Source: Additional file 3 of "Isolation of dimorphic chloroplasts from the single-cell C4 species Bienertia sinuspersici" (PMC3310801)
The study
Each photosynthetic leaf cell (chlorenchyma cell) of this plant has two chloroplast types. One is packed in a ball-like central cytoplasmic compartment, the other lies in a thin peripheral layer of cytoplasm; a large vacuole, crossed by cytoplasmic channels, separates them. The authors remove the cell wall with cellulase and test sucrose dilution as a step towards collecting the two types separately.

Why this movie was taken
It is one of three time-lapse movies of isolated protoplasts after dilution of the 0.7 M sucrose medium, here to 0.5 M (label in frame); the others use 0.1 and 0.2 M. Single panel, colour transmitted-light (apparently bright field) view; no stain is mentioned for it, and green is presumably natural chlorophyll colour. Black arrowheads in some frames were added by the authors. The printed clock runs from 00:32.00 to 01:46.00, read as min:s, apparently time since dilution (not stated). No scale bar in the frames.

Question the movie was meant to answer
How, if at all, do the protoplast and its internal compartments respond to this change in sucrose concentration?

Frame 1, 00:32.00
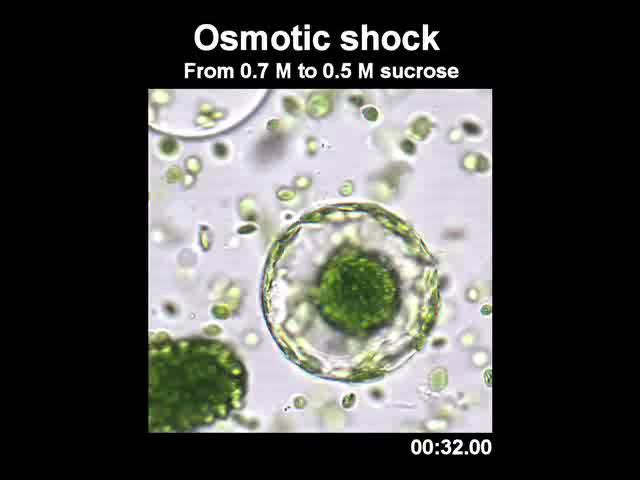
This chlorenchyma protoplast carries out C4 photosynthesis within one cell. In *Bienertia*, other work places the initial capture of carbon, by PEP carboxylase, in the cytosol. Peripheral chloroplasts regenerate the acceptor, PEP, while mitochondria in the central compartment release CO2 beside the Rubisco-rich central chloroplasts. The vacuole and its cytoplasmic channels separate the two domains, and the cytoskeleton is known to maintain them.

With its wall digested, the cell has only its plasma membrane to contain swelling. Dilution from 0.7 to 0.5 M sucrose should draw water in, mainly into the vacuole; the test is whether the membranes and the two-compartment layout tolerate that.

At 32 s, the protoplast is intact: its boundary is smooth, round and unbroken, and the peripheral chloroplasts lie flattened in a thin layer beneath it. The central chloroplasts remain packed in a compact ball slightly under half the cell's diameter, surrounded by mostly clear vacuole. Hazy material bridging this space is probably cytoplasmic channels, or peripheral chloroplasts above or below focus. Some swelling may already have occurred, but one frame cannot show it. Loose chloroplasts outside presumably come from cells broken during isolation or dilution, so not every cell survived the handling.

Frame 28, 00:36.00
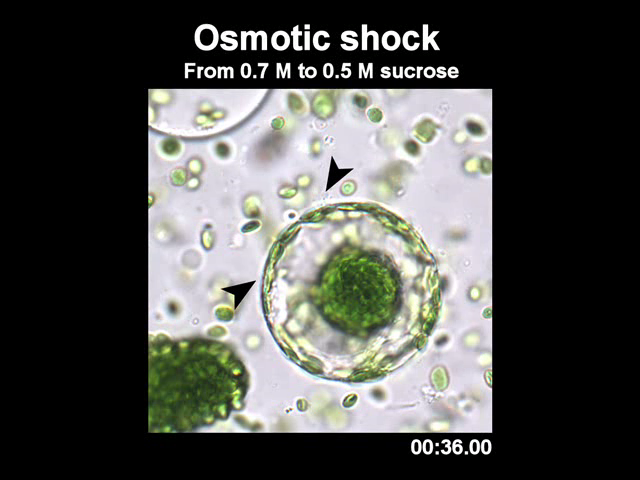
The protoplast holds both its volume and its two-compartment layout over these four seconds: its outline keeps the same diameter, the peripheral chloroplasts stay flattened beneath it, and the central ball neither shifts nor loosens. The authors' arrowheads now single out two places on the cell's edge, but the boundary there is still continuous, with no visible bulge or leak.

If the cell behaved as an ideal osmometer, going from 0.7 to 0.5 M would increase its volume by at most about 40%, or only about 12% in diameter. The steady size could mean that much of this swelling came before filming, or that water is entering too slowly to show in four seconds; the frames cannot separate these. The central chloroplasts look more distinct because the image is sharper, which is not evidence that they are separating. Hazy material still lies between ball and periphery, so any cytoplasmic channels there have probably persisted.

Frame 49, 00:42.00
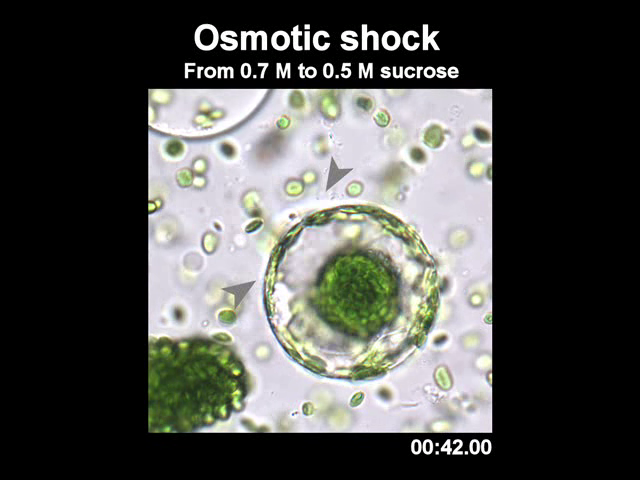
The protoplast has just given way at one stretch of its boundary, between the two marked points. Until 40 s the cell keeps its outline, then by 42 s a bright, diffuse fringe lies outside the rim there, tapering at both ends of the arc. The peripheral chloroplasts draw slightly inward all round the cell, which narrows by about 2-2.5%, or roughly 7% in volume. Osmotic entry of water would enlarge it, so this sudden shrinkage suggests that fluid has left the cell body. A focus shift is less likely to explain a fringe confined to one side.

The fringe could be cytosol or vacuolar sap escaping through a tear in the plasma membrane, or the start of a low, membrane-bounded bulge; no tear is resolved, and the layer of peripheral chloroplasts stays unbroken beneath it. No swelling beyond about half a percent in diameter preceded this, so the wall-less membrane may already have been close to its limit of stretch; membranes generally tolerate only a few percent of elastic area increase. The central chloroplasts remain in a compact ball and the peripheral ones remain inside, so the failure has not dismantled either compartment. Whether the tonoplast has also torn cannot be told.

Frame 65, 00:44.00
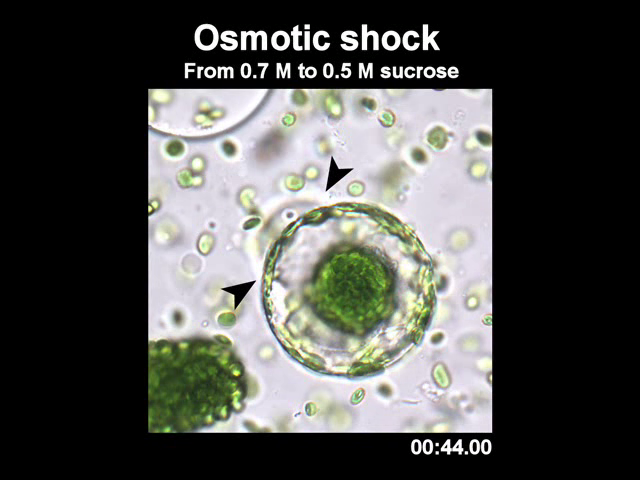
The protoplast now carries a rounded, chloroplast-free dome between the two marked points, so fluid has pushed out there rather than the cell swelling evenly. By 44 s the earlier fringe has become a pale swelling with a defined curved edge, reaching about a quarter of the cell's radius beyond the chloroplast layer.

Freely escaping sap should spread and fade, so this edge makes a membrane-bounded bleb likelier than an open rupture, and the narrowing of the cell body could reflect fluid moving into it. Plasma membrane probably lifted off a weakly anchored patch of cortex and filled with cytosol. A drop of extruded contents with a sharp refractive boundary remains possible, because the membrane is not resolved.

The peripheral chloroplasts stay in a continuous layer beneath the dome, and the cell body narrows by only about another 1%. The central ball stays compact but shifts toward the dome by about 3% of the cell's radius, so both compartments survive this local failure, although the ball is not quite fixed in place.

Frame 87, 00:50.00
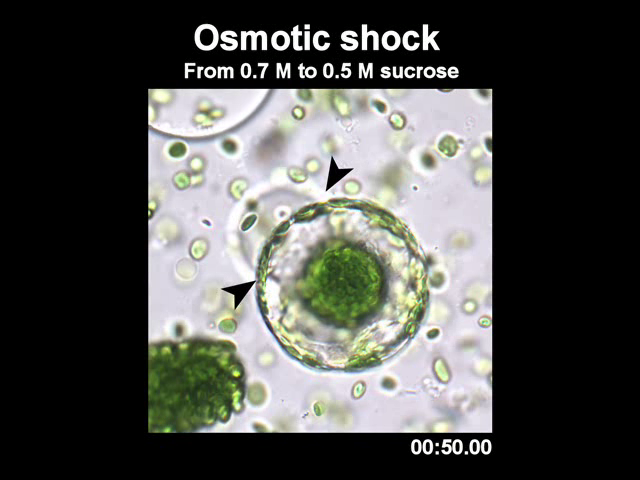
The dome keeps filling, so fluid is still moving out through this one patch of cortex while the rest of the protoplast holds. Its edge advances from about a quarter to 0.4 of a cell radius beyond the chloroplast layer, more slowly than it first appeared, and stays smooth and curved, which still favours a membrane-bounded bleb over sap dispersing from a tear.

The cell body narrows by less than 1% over these six seconds, bringing its loss since 40 s to about 4% in diameter, or roughly a tenth of its volume. By rough geometry the dome holds about 6% of the cell's volume, so the narrowing could have supplied all of it. Some fluid may even have escaped at the start, but an error of 1% in diameter is 3% in volume, so this is not secure.

The central ball shifts a further 3% or so of the cell's radius toward the dome. Fluid leaving on that side, or cytoplasmic strands, might draw it. No peripheral chloroplasts enter the dome, so their layer passes fluid but probably remains tethered to the cortex, perhaps by actin. The loose chloroplast now overlapped by the dome's edge was already outside and may lie at another depth; if it is truly within the dome, an unbounded extruded fluid becomes likelier.

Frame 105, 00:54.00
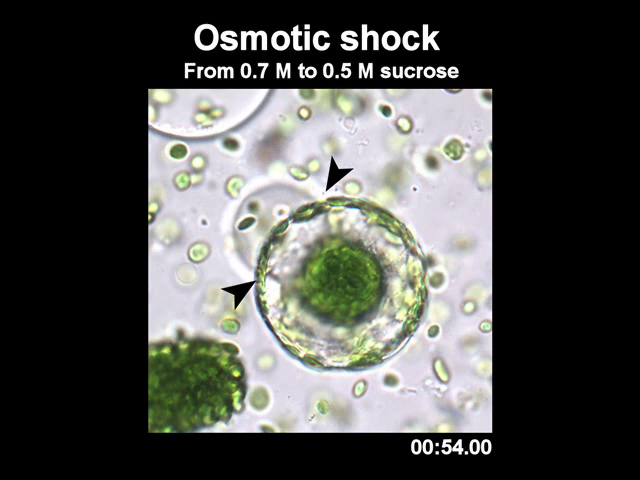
The dome is still filling, but only slowly, so the protoplast keeps shedding fluid through the same patch of cortex without collapsing. Over these four seconds the dome's edge creeps outward to roughly half a cell radius beyond the chloroplast layer and stays smooth. Its base remains confined to the arc between the two marked points, so the failure grows outward rather than spreading sideways. The cell body narrows by at most about 1%, too little to measure reliably, and water entry may be replacing part of what moves into the dome.

A retained, rounded edge still fits a bleb whose membrane is fed from folds or reserves, since stretch alone could hardly cover it. Yet the edge has advanced past the loose chloroplast, which shifted only slightly. A membrane in the same plane should have pushed it, so it probably lies above or below the dome; engulfment by unbounded fluid remains possible.

The peripheral chloroplasts stay in line under the dome and the central ball stays packed.

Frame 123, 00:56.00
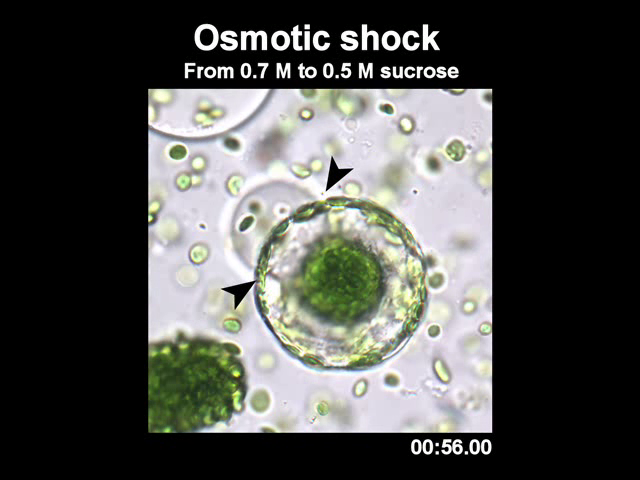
The protoplast goes on passing fluid slowly into the dome. Over these two seconds the dome's edge moves outward by about 2% of the cell's radius, the same pace as in the preceding seconds, and its base stays pinned between the two marked points. The cell body keeps its diameter. After the fast first seconds the outflow has therefore settled to a steady rate rather than dying away. The drop since 44 s suggests that the initial pressure driving fluid through this patch has partly dissipated, or that the dome's boundary now resists expansion; neither pressure nor tension can be read from the frames.

The loose chloroplast overlapped by the dome turns slightly but is not carried outward with the advancing edge. It therefore moves freely, which fits a position above or below the dome but does not rule out suspension in extruded fluid.

The peripheral chloroplasts remain in line beneath the dome and the central ball stays packed, so the slow outflow is still not disturbing either compartment.

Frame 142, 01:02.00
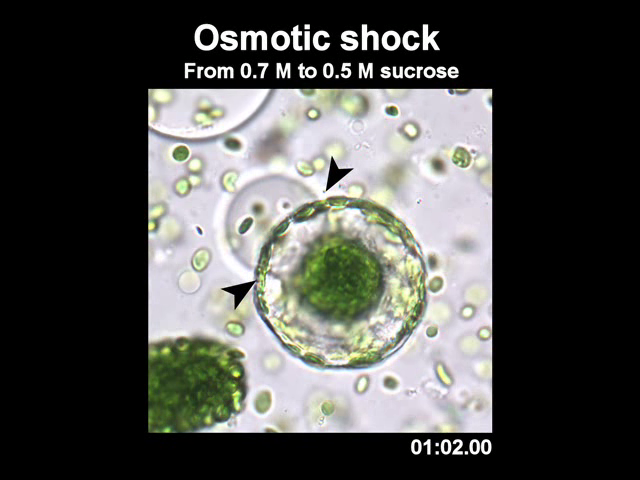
The protoplast is still feeding fluid into the dome: the edge advances by about 7-8% of the cell's radius in six seconds, much the same pace as just before. It now stands roughly 0.6 of a cell radius beyond the chloroplast layer. The advance adds roughly 2-3% of the cell's volume. Since 50 s the dome has gained about 5% of the cell's volume, which without replacement would have narrowed the cell body by close to 2%. The body has narrowed by no more than about half a percent in that time, so water is probably entering nearly as fast as fluid leaves.

A loose chloroplast just outside the edge shifts outward as the dome grows, fitting a bounded body that displaces medium, probably a membrane bleb. The one overlapped by the dome mainly turns in place, so its depth remains unresolved.

The base still stays between the marked points, the peripheral chloroplasts keep their line beneath it, and the central ball remains packed, so the outflow still spares the two-compartment architecture.

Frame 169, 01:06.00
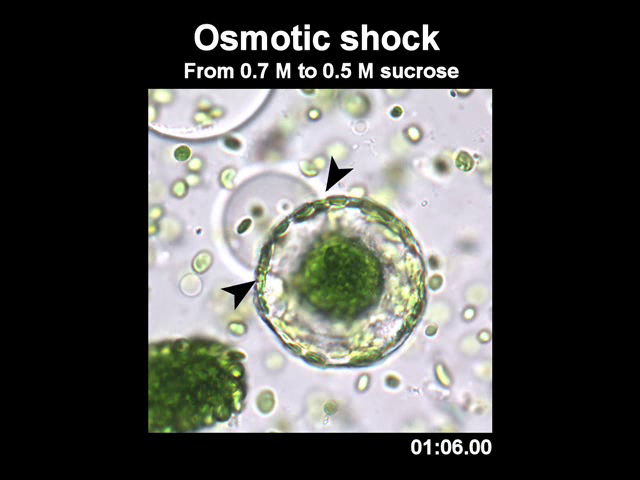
The protoplast goes on pushing fluid through the same patch of cortex with no clear slowing. The dome's edge gains another 4-5% of the cell's radius in four seconds, and the base stays confined between the marked points. The cell body keeps its diameter.

By rough geometry, the dome's surface now exceeds the patch it covers by about 15% of the whole cell's surface. The cell body's narrowing since 40 s, about 4% in diameter, has freed roughly half of that, so a plasma-membrane bleb could be fed largely by membrane flowing in from the rest of the cell. The remaining 7% or so still exceeds the few percent a membrane can usually stretch and would need folds or internal membrane stores. Vacuole herniating through a torn plasma membrane, bounded by tonoplast, would also give a clear, smooth dome; the frames cannot tell these apart.

A loose chloroplast beside the edge is again displaced outward, which supports a bounded body. The peripheral chloroplasts stay aligned and the central ball stays packed, so neither compartment is being drawn into the dome.

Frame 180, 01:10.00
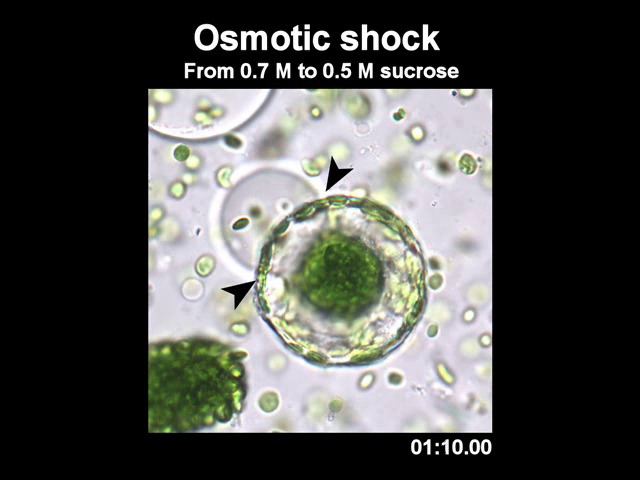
The protoplast keeps inflating the dome at an almost unchanged pace, and nothing yet opposes it enough to stop it. The edge gains about another 4% of the cell's radius in four seconds, the base stays between the marked points, and the cell body keeps its diameter. The dome stays clear and sharp-edged, with no granules or chloroplasts passing into it from the cell. That suits vacuolar sap or organelle-poor cytosol, but mitochondria might be too small to see.

The loose chloroplast overlapped by the dome now turns and also shifts outward by roughly as much as the edge, so my view that it mainly turns in place no longer holds. It could be carried by fluid inside the dome or pushed by medium flowing over the dome's surface. Loose chloroplasts just beyond the dome also move outward, against the general drift of others, which again fits displacement by a bounded body.

The aligned peripheral chloroplasts and packed central ball show no visible change.

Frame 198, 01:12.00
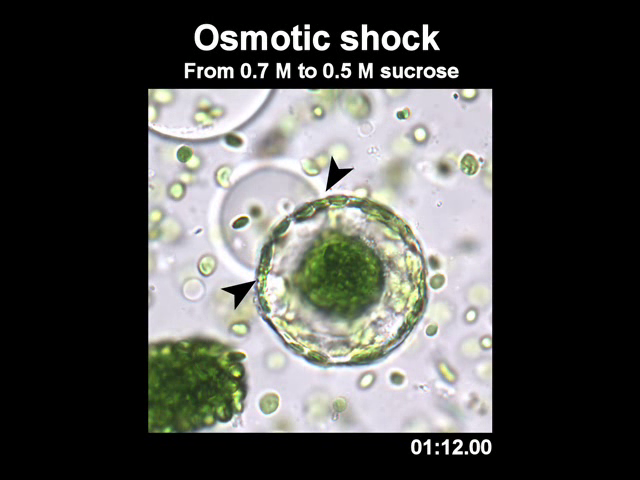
The protoplast keeps feeding the dome, with no sign that the outflow is stopping or that the dome's boundary is giving way. In two seconds the smooth edge advances by roughly 1-1.5% of the cell's radius, somewhat less than the 2% or so of earlier two-second steps, while the base stays between the marked points. One small step is close to the measurement error, so it hints at slowing without proving it. Since 62 s the cell body has narrowed by a little under 1%, which by rough geometry would supply over half of what the dome gained in that time, so the cell's own contents now seem to contribute more and water entry less.

The loose chloroplast overlapped by the dome moves outward by about as much as the edge, as it did before 70 s. It does not join the general drift of loose chloroplasts in the medium, which suggests that it is sheltered from that flow, either inside the dome or close against its surface.

The line of peripheral chloroplasts remains in place. The ball stays packed, but over the last ten seconds or so it has crept a few percent of the cell's radius toward the dome.

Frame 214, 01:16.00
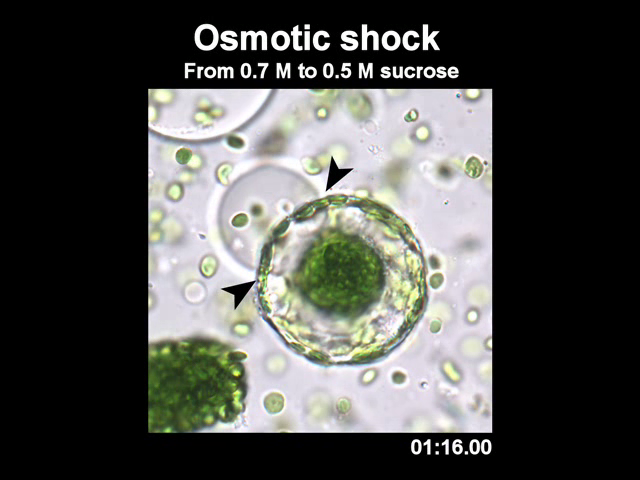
The protoplast is still pushing fluid into the dome, but perhaps more slowly: the edge gains only about 2-3% of the cell's radius in four seconds, against roughly 4% in earlier intervals of that length. The difference is close to what can be measured, and a wider dome needs more fluid for each step, so this need not mean that the driving pressure is falling. The base stays between the marked points and the edge remains smooth.

The loose chloroplast overlapped by the dome changes from a narrow to a rounder profile, most simply a disc turning its face toward us rather than osmotic swelling. It and a blurred neighbour shift only slightly, while many chloroplasts in the open medium drift farther. That again suggests shelter by the dome, without showing whether they are inside it.

The cell body keeps its diameter, the peripheral chloroplasts stay aligned and the central ball stays packed, so the architecture still tolerates the outflow.

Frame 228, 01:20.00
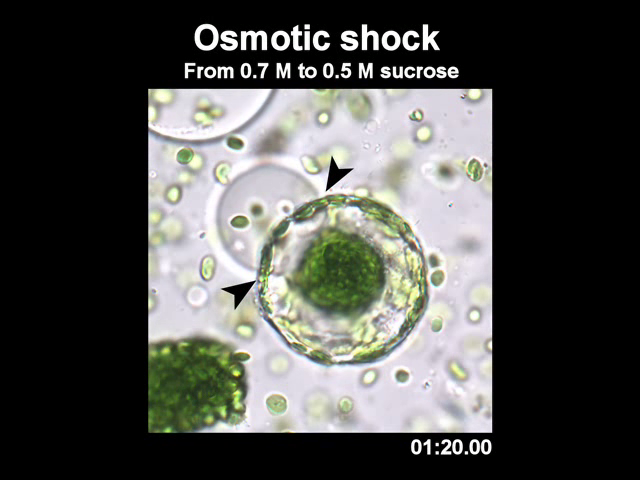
The protoplast keeps inflating the dome. Its smooth edge again gains only about 2% of the cell's radius in four seconds, so the slowing suspected at 76 s now looks more likely real. The dome is already rounder than a hemisphere on its base, where further growth flattens its curvature. A constant-tension membrane would therefore resist less, so a weaker driving pressure, rising tension or limited membrane supply would better explain the slowing.

By rough geometry, the dome now holds about a sixth of the cell's starting volume. The cell body has narrowed by about 5% since 40 s, in steps too small to see singly, and so has lost some 14% of that volume. Most of the dome's fluid could therefore have come from the cell body, with net water entry of only a few percent.

The loose chloroplast overlapped by the dome keeps roughly the broader profile it turned to, with little change in area; that fits rotation rather than swelling. Neighbours beside the edge still shift outward against the surrounding drift. The peripheral chloroplasts hold their arrangement, and the packed central ball goes on edging toward the dome.

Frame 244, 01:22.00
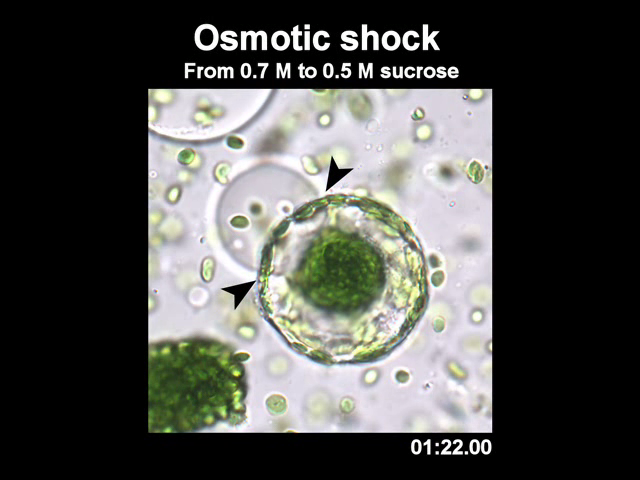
The protoplast keeps filling the dome, very slowly. Over these two seconds the edge advances by about 1% of the cell's radius, close to the limit of measurement but in line with the steps since 76 s, so inflation is slow rather than stopped. The dome does not deflate, so its boundary is still holding the fluid.

The persistence of that boundary is informative. Small solutes would typically diffuse far beyond the width of this dome within the roughly 40 seconds since it formed, yet its edge remains smooth and sharp. This makes unbounded, miscible sap very unlikely; plasma membrane or tonoplast probably encloses the fluid.

The overlapped chloroplast, already outside before the dome arrived, then probably lies above or below it. It hardly moves while many chloroplasts in the medium drift together, perhaps because it is held in still fluid against the dome. The peripheral layer and central ball remain intact.

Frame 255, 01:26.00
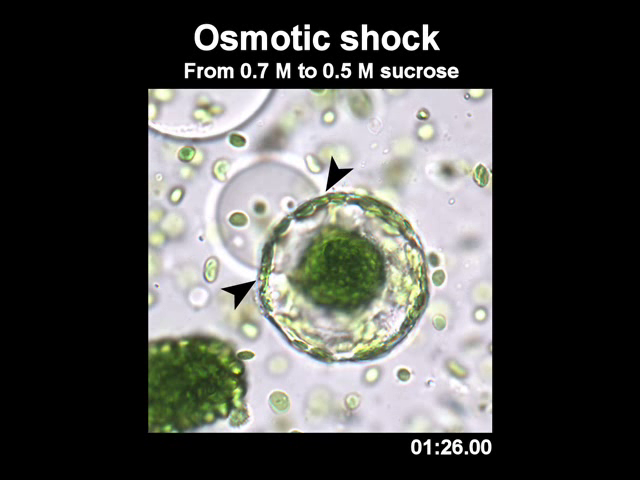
The protoplast slows its filling of the dome further. Once the small shift shared by the cell, the dome and neighbouring bodies is allowed for, the dome's edge gains about 1% of the cell's radius over four seconds, roughly half the pace of the seconds before. A single step this small is near the measurement error, but it continues the slowing since 70 s. The dome neither deflates nor sharpens at its neck, so fluid flow may be fading because pressures in the cell and dome are equalising, or membrane supply may be running out; a partly closed connection is also possible.

The blurred chloroplast overlapping the dome and a small round body beside it move with the free chloroplasts, so I was wrong to treat that neighbour as sheltered; both probably lie above or below the dome. The sharper chloroplast instead keeps pace with the dome and may rest against its surface.

The cell body, peripheral layer and packed central ball keep their form.

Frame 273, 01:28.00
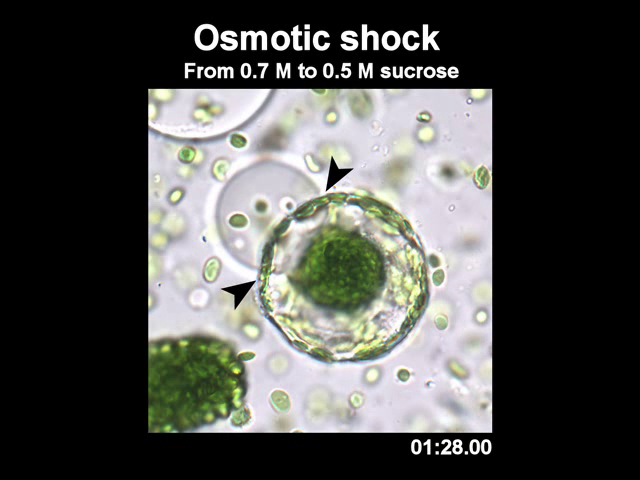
The protoplast shows almost no change in these two seconds: the dome's edge moves by well under 1% of the cell's radius, within error, and neither dome nor cell body measurably shrinks. With growth now so slow, one short interval cannot tell a pause from a stop. The boundary still holds fluid and a large continuing leak is unlikely.

Approach to osmotic equilibrium could explain the slowing. The dome holds between a sixth and a fifth of the cell's starting volume, but the cell body has lost some 15% since 40 s, so the net gain is only about 3%, far inside the 40% upper limit for an ideal osmometer. Much swelling may have preceded filming. Water entry may therefore be running its course at 0.5 M, although limited membrane supply or a narrowing neck remains possible.

The sharp chloroplast overlapped by the dome hardly moves, while the blurred one shifts slightly, in keeping with their different depths. The peripheral chloroplasts remain aligned and the central ball packed, so this dilution has still not separated the two compartments.

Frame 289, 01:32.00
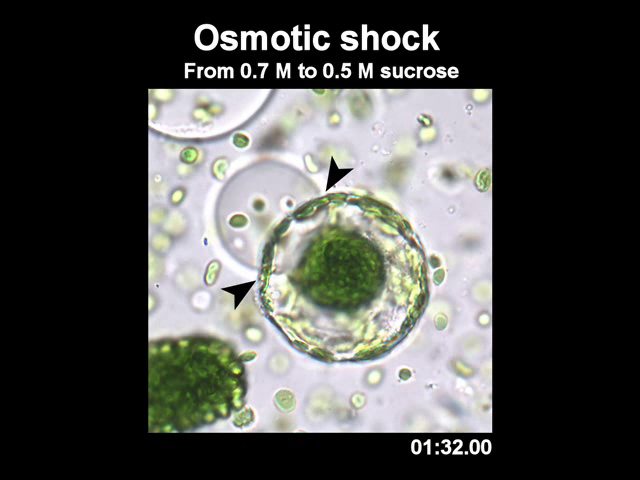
The protoplast is still feeding the dome by slow creep. The edge moves outward by about 1-1.5% of the cell's radius in four seconds, and over the ten seconds since 82 s it has gained nearly 3%, which is more than the measurement error. The cell body narrows slightly over the same ten seconds, enough to supply roughly half of that fluid or more. The membrane probably enclosing the dome is therefore mechanically stable but not static, and a fully closed neck becomes less likely; fading pressure or limited membrane supply would still look like this.

The sharp chloroplast overlapping the dome stays in place. The blurred one now shifts outward, against the drift of many free chloroplasts, so the shared motion I reported at 86 s was not a reliable guide to its position; it may be in a different layer of flow or near the dome's surface.

The peripheral chloroplasts stay aligned and the central ball packed, so both compartments tolerate this sustained bulge without releasing visible chloroplasts.

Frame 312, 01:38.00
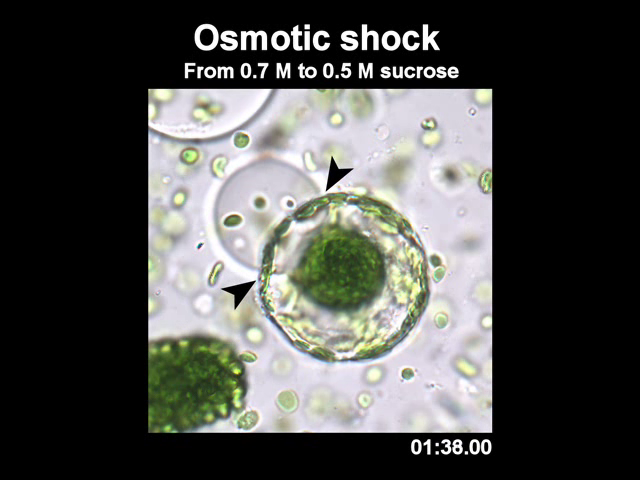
The protoplast keeps leaking a trace of fluid into the dome. The dome's edge moves out by about 1-1.5% of the cell's radius in six seconds, a further step in the same slow creep. With no deflation and almost no change in the cell body over this interval, near osmotic balance or a slow membrane supply would both fit.

The sharp chloroplast overlapping the dome now moves outward by about 6% of the cell's radius and tilts, far outpacing the edge and opposing the drift of nearby free chloroplasts. My suggestion that it keeps pace with the dome therefore fails, and so little inflation cannot explain its motion. It might be sliding off the dome's curved surface or following a local current, inside or outside. The blurred chloroplast shifts only a little.

The peripheral layer and central ball remain unchanged.

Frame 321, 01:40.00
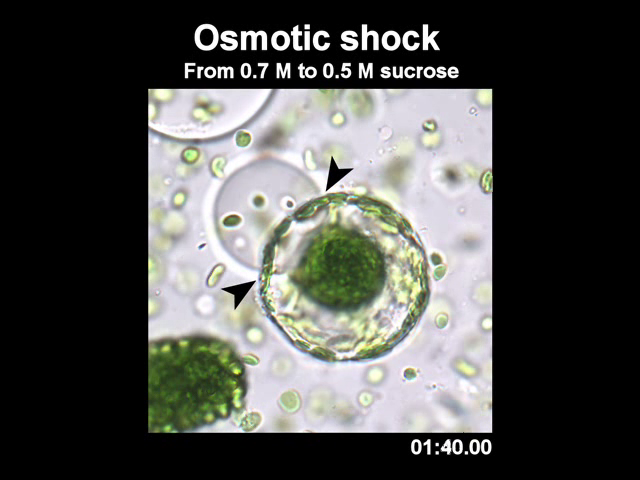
The protoplast barely changes over these two seconds. The dome's edge moves outward by about 1% of the cell's radius at most, near the measurement error but in the direction of the slow creep seen since 82 s. The dome does not deflate and the cell body keeps its diameter within error. The enclosing membrane is therefore holding a volume close to, though probably not quite at, balance with 0.5 M sucrose.

The sharp chloroplast overlapping the dome has all but stopped, so its earlier outward move was a short-lived displacement, more like a brief local current than steady sliding. The blurred, rounder one instead shifts outward by about 2% of the cell's radius, so the two still move independently of each other and of dome growth.

The peripheral chloroplasts remain aligned and the central ball packed.

